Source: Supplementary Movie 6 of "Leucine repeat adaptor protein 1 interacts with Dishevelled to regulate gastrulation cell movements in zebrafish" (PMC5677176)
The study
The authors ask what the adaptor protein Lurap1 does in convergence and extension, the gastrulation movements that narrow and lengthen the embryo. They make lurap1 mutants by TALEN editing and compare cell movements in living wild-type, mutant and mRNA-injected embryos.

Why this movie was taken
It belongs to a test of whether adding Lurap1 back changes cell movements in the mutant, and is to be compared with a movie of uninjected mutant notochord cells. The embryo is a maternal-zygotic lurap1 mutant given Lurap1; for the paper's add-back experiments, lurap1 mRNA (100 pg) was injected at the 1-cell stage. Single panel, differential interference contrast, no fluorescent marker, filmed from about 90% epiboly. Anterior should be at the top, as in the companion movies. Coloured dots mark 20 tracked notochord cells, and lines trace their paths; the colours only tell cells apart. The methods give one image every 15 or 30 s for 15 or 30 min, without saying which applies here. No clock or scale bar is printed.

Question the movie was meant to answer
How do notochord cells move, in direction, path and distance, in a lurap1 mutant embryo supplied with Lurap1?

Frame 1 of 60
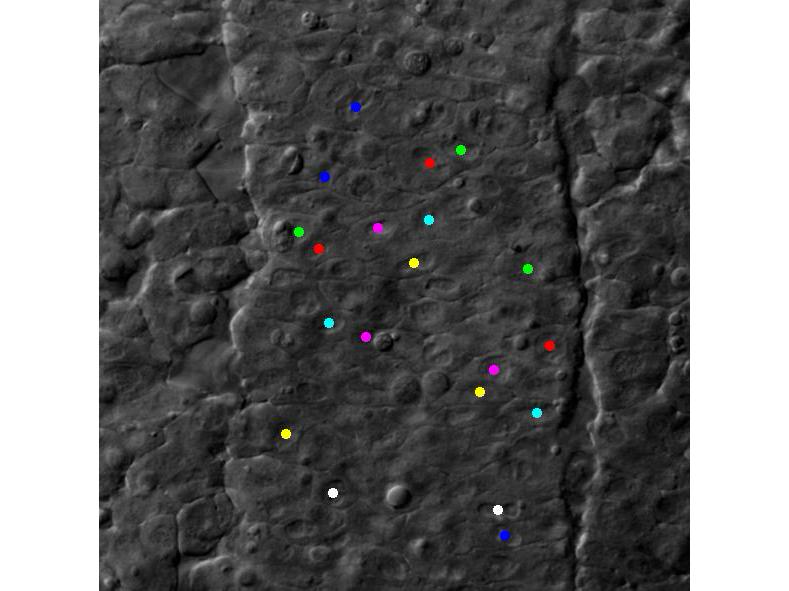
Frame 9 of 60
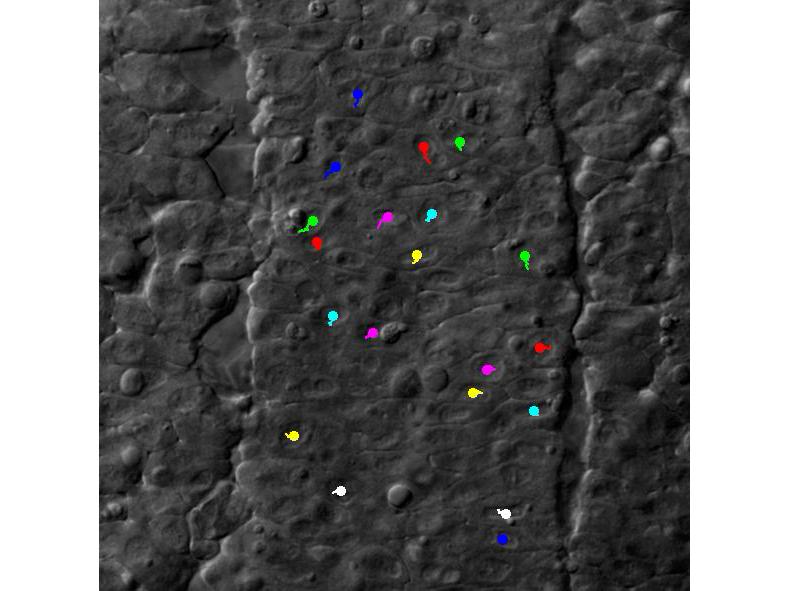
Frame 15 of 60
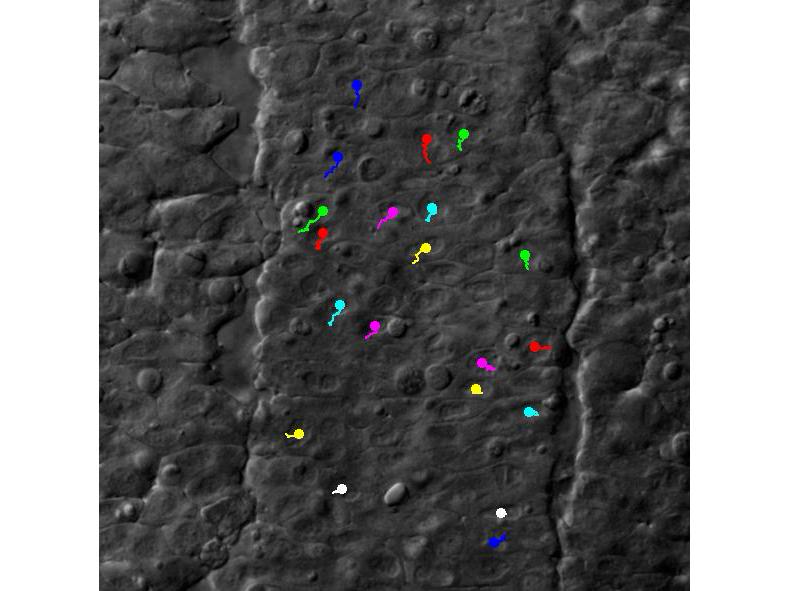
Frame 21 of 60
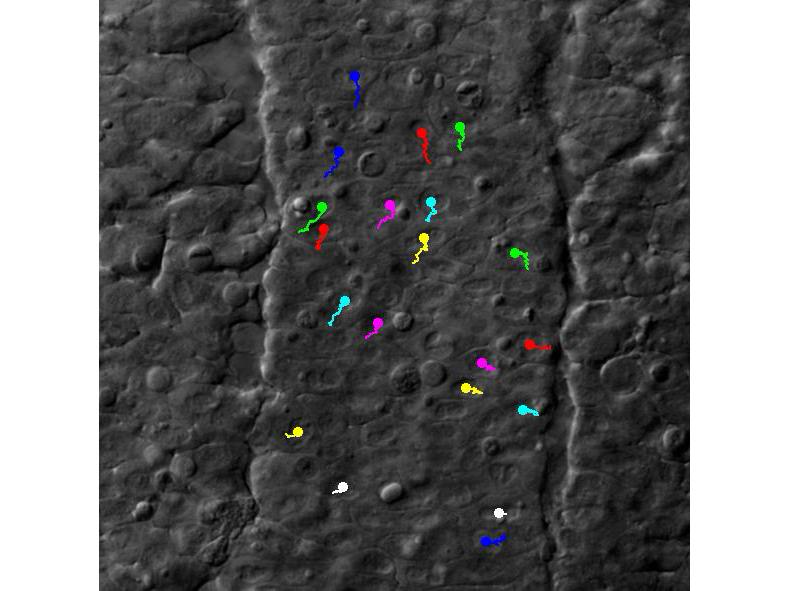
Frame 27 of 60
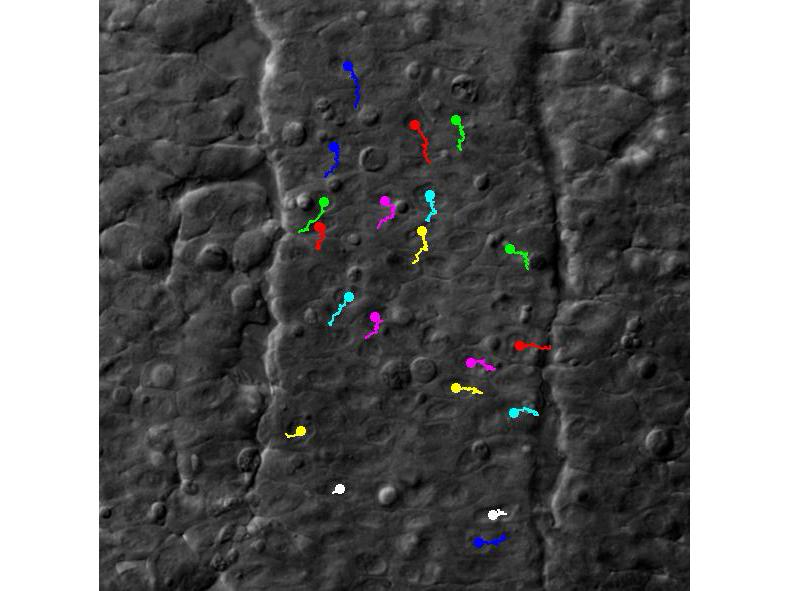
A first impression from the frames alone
Extension is concentrated in one transverse belt, at the level of the paraxial furrow. Seen, by rough measurement on the contact sheets: the two straight-border cells on either side of the furrow level move apart along the axis by about 40%. On the scalloped side, the cells spanning a similar level separate by roughly a third. Stretch ahead of and behind this belt is only about 10%. The overall 18% therefore averages a steep local step between an anterior group that advances and a posterior group that barely does. Granules inside the belt advance by an intermediate amount, which argues against a tracking artefact. Inference: intercalation may be locally intense here, linked to a forming segment boundary or to a moving front of convergence and extension. The match with the furrow could be coincidence.

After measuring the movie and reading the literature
No sharp stretch belt beside the tissue furrow
Two pairs of marked cells do move apart by 44% and 33%, but the tissue around them shows at most a slight extra stretch level with the furrow, within a broad zone of about 15-25% stretch that continues to the back of the field.

As notochord precursors slot between each other the axis narrows and lengthens. The first reader proposed that, in this lurap1 mutant given Lurap1, lengthening is concentrated in one transverse belt level with a furrow in the neighbouring paraxial mesoderm. The decisive test, dense cell tracking in several rescued embryos, cannot be run: the paper has one such notochord movie.

The numbers behind the claim hold. The straight-border pair flanking the furrow separates by 44% and the scalloped-side pair by 33%. But the next pair back shortens on each side, by 9% and 7%. Given the scatter among the 20 cells, a smooth profile would give that pair 44% or more in 6-9% of simulations: uncommon, not decisive.

I therefore measured motion of the whole tissue with the overlay masked. It matches the dots well (r=0.96 along the axis, 16 dots). Tissue around the straight-border pair stretches by 18%. At the furrow level both edge lanes show no excess; the middle lane does (22% against 12%). A furrow belt scarcely improves on a straight line, while one bend fits far better, about 7% ahead of y290 and 20% behind. The scalloped-side stretch is locally real but mostly behind the furrow. A whole-width synthetic belt of the claimed size was recovered by this method.

Some results go the other way. In 6 of 8 lengthwise strips the furrow window stretches slightly more than both front and back (21-26% against 16-21% behind), though the mean at the furrow, 15%, is not above the 18% behind, because the two scalloped-most strips are negative. The wild-type movie shows a similar slight excess in the same image window in 5 of 8 strips, the mutant in 2 of 8. I did not score furrows in those movies, and the axial levels are unmatched. Flow also under-reads the fastest front dots by 7-11 pixels, so the contrast between front and back is uncertain; dots alone support only a weak bend.

The paper already plots displacement at three axial positions in wild type and mutant (Fig 2j). It does not plot the rescued notochord: Supplementary Fig 5 covers lateral cells only. Zebrafish strain maps at these stages already describe inhomogeneous deformation (PMC8481280).

My conclusion covers this embryo only: the sharp belt is a small-sample effect on a broad, probably posterior-weighted stretch. Seen: the pair values, their shrinkage in the surrounding tissue, and the lack of an edge-lane excess. Untested: that intercalation or cell depth causes the scatter, and whether the mild excess or bend near the furrow level is more than coincidence.

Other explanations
1) Sharp belt tied to the furrow, about 40% against 10%: about 4%. For: two dot pairs; middle lane 22 against 12%. Against: both edge lanes show no excess, wild type has the same slight mid-field excess in 5 of 8 strips, and a whole-width synthetic belt would have been seen.
2) Mild local excess or a step in stretch near the furrow level: about 15%. For: 6 of 8 strips; bend at y290. Against: mean at the furrow is not above the mean behind; the bend falls at y370 in the mutant and y180 in wild type. Whether the furrow causes it is untested.
3) Tracking, depth or curvature artefact producing part of the pattern: about 6%. Green and red dots depart from the flow in opposite senses. Uniform drift cannot create strain; specimen curvature and cell layers were not measured.

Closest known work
Nearest opened other than the source: PMC8481280 (passages), light-sheet strain maps of zebrafish gastrulation. Same: AP expansion with ML compaction on the dorsal side, deformation stated to be inhomogeneous, 30-min integration, 90% epiboly included; a local ML expansion in paraxial mesoderm precedes somites. Differs: coarse tissue domains, no notochord belt at a furrow, no lurap1. Source PMC5677176 (opened): displacement rising with anterior position at three levels, wild type and mutant; no rescue notochord plot. PMC7250581 and PMC5882663: search openings only, not opened; AP patterning, PCP, notochord boundary. Left as new: nothing established; only an unreplicated profile of one rescued embryo.

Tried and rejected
First dot tracker found 16 of 20 dots; seeded tracker followed 19 of 20, one end corrected by eye. First flow run gave no output and was rewritten. Line, bend, furrow-fixed and freely placed belt compared in three lanes, whole width and time halves and on dots alone. Synthetic belt and uniform fields. Scatter simulation for the pair values, eight-strip comparison in three movies, and stretch in fixed image position, which is jagged at 25-px steps (22-26% at y285-335, 31% at y385, also 26% at y185).

